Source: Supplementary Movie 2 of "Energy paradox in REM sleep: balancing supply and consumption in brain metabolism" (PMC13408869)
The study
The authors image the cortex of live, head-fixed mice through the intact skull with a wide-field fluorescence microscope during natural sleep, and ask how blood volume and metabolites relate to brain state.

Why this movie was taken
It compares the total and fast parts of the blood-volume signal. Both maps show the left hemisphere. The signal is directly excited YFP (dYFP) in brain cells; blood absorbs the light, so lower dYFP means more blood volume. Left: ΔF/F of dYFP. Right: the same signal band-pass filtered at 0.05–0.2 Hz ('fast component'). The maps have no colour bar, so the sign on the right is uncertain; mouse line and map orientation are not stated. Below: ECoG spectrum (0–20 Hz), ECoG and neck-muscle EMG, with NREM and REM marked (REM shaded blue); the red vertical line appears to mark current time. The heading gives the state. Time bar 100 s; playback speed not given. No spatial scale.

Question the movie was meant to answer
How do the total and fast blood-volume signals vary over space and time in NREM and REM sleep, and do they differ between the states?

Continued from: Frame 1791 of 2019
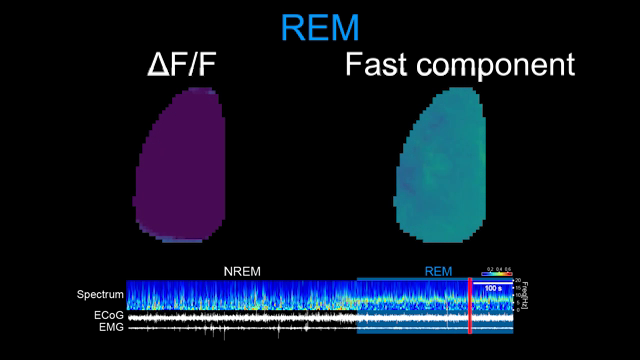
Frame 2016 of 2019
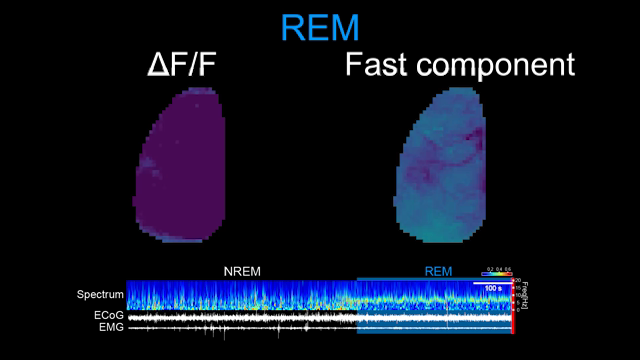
The REM cortex keeps its large blood volume for a final 110 s or so, to the end of the record, with neighbouring territories filling and emptying in opposition. Central and posterior-lateral branches empty together about 5–7 s in. Frontal-lateral fast dYFP is then high about 16, 37, 59 and 95 s in, while tissue just behind is mildly low; at about 50 and 75 s this reverses, with branching vessels behind emptying as frontal-lateral cortex fills or rests. Posterior-medial cortex stays near neutral, so local neural drive or vasomotion fits better than a shared neuromodulatory pulse.

At the end, frontal-lateral cortex fills first and fast dYFP then falls across most of the hemisphere, deepest along branching vessels and the midline, although band-pass filtering can distort the end of a record. Small lateral patches lift off the total-dYFP floor from about 55 s and stay lifted through opposite fast phases, so those vessels probably lose a little volume slowly; elsewhere dilation holds.

Theta persists and the EMG is quiet, with no sign of arousal. In this animal, REM differs from NREM in two ways: dilation is sustained and widespread, probably with low noradrenergic tone, and the fast swings are smaller, about a third to a half of their NREM size. Vessel oscillations also diminish in REM in other work (PMC9941497).

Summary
Smooth muscle on cortical arteries and arterioles sets how much blood the brain holds, and dYFP falls as blood absorbs more light. During about 600 s of NREM, cortical vessels repeatedly filled and emptied around a fairly steady baseline. Some swings stayed mainly frontal-lateral (about 285–297 and 482–490 s). Others crossed the hemisphere, some with frontal-lateral cortex leading by a few seconds (about 335–368 s), others running the opposite way (about 75–95 and 566–571 s).

A large filling about 45 s before scored REM reversed only by about two-thirds. From about 30 s before REM, total dYFP stayed below its usual NREM range; it dipped further at onset, eased partly, then fell again from posterior-medial cortex outward from about 30 s into REM. Most of the hemisphere was at the display floor by about 680 s, and nearly all by 700 s, to the end (about 1,009 s).

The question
The movie answers it for this one transition. The total signal differs clearly: NREM changes reverse within seconds (frames 577–589, 971–981), whereas REM brings a sustained, nearly hemisphere-wide rise in blood volume that starts before scored REM (1137–1361) and holds (1521, 2016).

The fast component is weaker in REM. Its pixel fluctuation falls by about 45% overall, and to about a third of the NREM value after frame 1536; clipping of the largest NREM swings means the true fall is probably larger. Its swings are also less shared: the mean correlation between distant pixels falls from about 0.69 to 0.53, and front and back often move in opposition (1655–1681, 1885–1897). A few strong, near-hemispheric REM swings remain (1341, 1526). Direction is mixed in both states when all cycles are pooled, so this movie alone does not show one consistent flow direction. Missing colour bars and clipping of total dYFP hide the size of the REM gain, and this is one REM episode in one animal. The fast map's sign follows from its positive correlation with the total map in every region.

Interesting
1. The REM dilation reaches the floor first in posterior-medial cortex, retrosplenial by the atlas outline in the companion movies, and last in frontal cortex (1265–1401). A companion movie of another recording shows the same order. Retrosplenial and visual cortex are more active in REM in other work (PMC9653484), so regional neural drive may seed the rise. The order is fairly certain here; its cause is not. Calcium and blood-volume imaging with retrosplenial silencing would test this.

2. Branching vessels swing more than the tissue between them in both states and sometimes recover late (736, 1131, 1536). Pial arteries may carry much of the fast signal, with veins adding delay. Confidence is moderate, because vessel types are unidentified. Two-photon diameter measurements in labelled arteries and veins would separate them.

3. Blood volume leaves its NREM range about 30 s before scored REM, as pial arteries do in transitional sleep in other work (PMC9941497), and the fast swings shrink as the dilation deepens. Vessels that are already wide may have less room to swing, or the rhythmic drive may fade with noradrenaline. Confidence in the timing is moderate, from one transition; the cause is open. A noradrenaline sensor recorded alongside dYFP, with locus coeruleus stimulation or silencing, would test it.

